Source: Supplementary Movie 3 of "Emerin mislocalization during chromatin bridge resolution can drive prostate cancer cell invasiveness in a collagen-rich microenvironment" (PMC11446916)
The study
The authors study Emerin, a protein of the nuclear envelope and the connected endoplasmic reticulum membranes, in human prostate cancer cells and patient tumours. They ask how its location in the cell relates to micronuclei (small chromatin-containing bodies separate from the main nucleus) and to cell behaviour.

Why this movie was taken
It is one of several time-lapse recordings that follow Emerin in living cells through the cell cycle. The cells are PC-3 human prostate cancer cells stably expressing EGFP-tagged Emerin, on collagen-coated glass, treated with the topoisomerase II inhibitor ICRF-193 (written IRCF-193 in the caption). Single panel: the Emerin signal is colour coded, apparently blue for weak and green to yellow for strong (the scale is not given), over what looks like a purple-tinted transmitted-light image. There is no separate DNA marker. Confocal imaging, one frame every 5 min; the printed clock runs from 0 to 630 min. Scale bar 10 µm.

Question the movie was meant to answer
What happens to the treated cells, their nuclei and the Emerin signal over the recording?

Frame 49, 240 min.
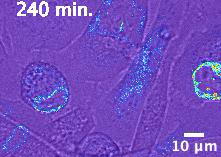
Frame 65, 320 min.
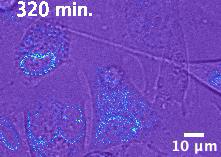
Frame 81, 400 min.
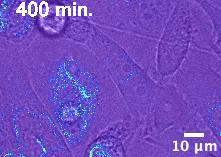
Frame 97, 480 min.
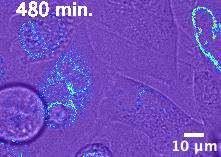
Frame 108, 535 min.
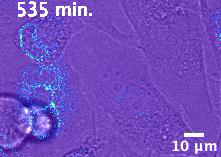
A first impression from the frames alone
Emerin stays abundant in the cytoplasm about nine hours after mitotic exit. Seen: diffuse Emerin fills the fused cell from about 170 to 630 min. Both nuclei eventually get rims, but these look thin or broken beside the crisp rims of neighbours such as the bright folded nucleus at 450-520 min. Before mitosis the same cell had a sharp rim and only faint cytoplasmic Emerin. Established: Emerin normally gathers on chromatin in telophase and is retained by BAF and A-type lamins, so hours of diffuse signal are unexpected. Inference: the post-mitotic envelope may lack lamin A/C or BAF binding sites, Emerin may stay phosphorylated, or bridge tension may disturb the lamina. The before-and-after difference within one cell makes overexpression alone a weaker explanation. One cell and no untreated control limit the claim.

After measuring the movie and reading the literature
Envelope protein returns only partly after failed division
In one drug-treated cancer cell that failed to separate its daughters, the two nuclei regained a ring of the membrane protein Emerin about half as bright as before, while the Emerin left in the cytoplasm ended only about a third higher; whether this is abnormal is unknown because no untreated division was filmed.

What cannot be tested comes first. No untreated division is available, and there is no lamin, BAF or DNA marker and only one optical section, so neither abnormality nor mechanism can be decided. The account below rests on one cell.

Before division this cell has one nucleus with a sharp Emerin rim. It enters mitosis at about 50 min, divides with a bridge, and its daughters rejoin as a binucleate cell. One rim-finding routine gave a rim/cytoplasm index of 6-8 before mitosis (5 frames), 1.4 at 195 min and 1.7-2.0 at 320-500 min. Late values were 2.0-4.2 for one nucleus per frame, but 1.7-2.8 when both nuclei were measured in five frames at three path widths. The metaphase null is 1.25-1.36. The low contrast is therefore real and recovery is slight.

The emphasis changes: late cytoplasm is only 1.34 times its earlier level, while the rim is half as bright. I first thought one Emerin pool shared by two nuclei explained this, because uncorrected rim times perimeter overlapped. Subtracting cytoplasm removed the overlap: the late pool is 0.36-0.40 of before. Whole-cell in-plane signal is retained, so this looks like redistribution. The display floor at 62 exaggerates every ratio; rough inversion gives 1.5-1.7 before and 1.16-1.44 late.

Across movies, the fall occurs in 2 of 3 treated divisions: here and in Movie 1, not in Movie 2, whose mother cell already had strong cytoplasmic Emerin. Cytoplasmic signal is also visible in interphase cells of Movies 4 and 6.

The best reading, inferred at about 0.45, is slow and incomplete return of tagged Emerin from the ER. A cytoplasmic fraction at telophase is published. The paper's live cells before micronucleus formation span about 1.0-1.8, though its metric may differ. A lasting retention defect, about 0.25, remains open and gained from the corrected test.

The source paper shows this cell to 250 min in Fig. 3a and plots NE/cytoplasm ratios around micronucleus formation. Its fixed cells without micronuclei mostly have more Emerin at the envelope than in cytoplasm, and it treats the micronucleus as the sink. It does not follow the ratio in binucleate cells. What remains new is that time course in one cell; the useful test is untreated and bridged divisions measured over time.

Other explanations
1. Lasting retention defect of the rebuilt envelope (fewer lamin A/C or BAF sites, phosphorylated Emerin, bridge tension): about 0.25, raised after the corrected-pool test. For: corrected rim pool 0.36-0.40 of before, little recovery by 625 min; Movie 1 agrees. Against: Movie 2 does not; no marker and no untreated control.

2. Bridge or inter-nuclear membrane as an Emerin sink without a micronucleus: about 0.1. For: bright streaks between the nuclei at 375-555 min; Fig. 2f shows Emerin on bridges with and without drug. Against: a sink does not predict more diffuse cytoplasm; streaks not quantified.

3. Focus, cell height and display: about 0.15 as main cause. For: 1.8-fold rim change in 35 min before mitosis; display floor of 62; pre-mitotic cytoplasm measured at one pole. Against: low ratios in every late frame measured and at three path widths; sharp neighbours in the same frames.

4. Sharing of one pool between two nuclei: about 0.05 as main cause. It contributes to lower rim brightness but fails the corrected test.

5. Overexpression alone: not sufficient, since this cell had a clear rim before; it can explain Movie 2's high cytoplasm throughout.

6. Bleaching: unlikely.

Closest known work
Nearest, opened: PMC11446916 (source). Same: bridged divisions under ICRF-193 and lowered NE/cytoplasm Emerin, with this very cell in Fig. 3a. Differs: reported and plotted for cells with Emerin-rich micronuclei. What is left as new: the time course of a lowered ratio in one binucleate cell without one.

PMC6468536 (opened, passages). Same: part of emerin stays cytoplasmic at telophase; diffuse cytoplasmic staining stronger than LAP2beta's; EGFP-emerin used. Differs: mostly fixed HeLa mitoses; no hours-long follow-up in the passages read.

PMC12393879 (opened, passages). Same: tagged emerin in the continuous NE/ER network, affected by tag position. Differs: secretory traffic, not mitotic exit.

PMC10353892 (abstract only): Drosophila emerin and PP2A-B55 in envelope reassembly. PMC7140434 (abstract only): emerin can occur in the ER. PMC5974750 (only the abstract was available): general review.

No paper with this measurement turned up in 8 searches.

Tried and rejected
Dilution over two nuclei as the main explanation: rejected after the cytoplasm-corrected rim pool came out at 0.36-0.40 of before. Green-channel excess: near-zero cytoplasm gave ratios up to 171. Automatic hue map with missing pixels: viewing only. Bright neighbours as sole comparator: they differ in Emerin level and state. Dim neighbours: comparison region was inside the outline, so unusable for a ratio. Movie 2's left neighbour (2.9-4.5): division history unknown. Frame repeats: none flagged.

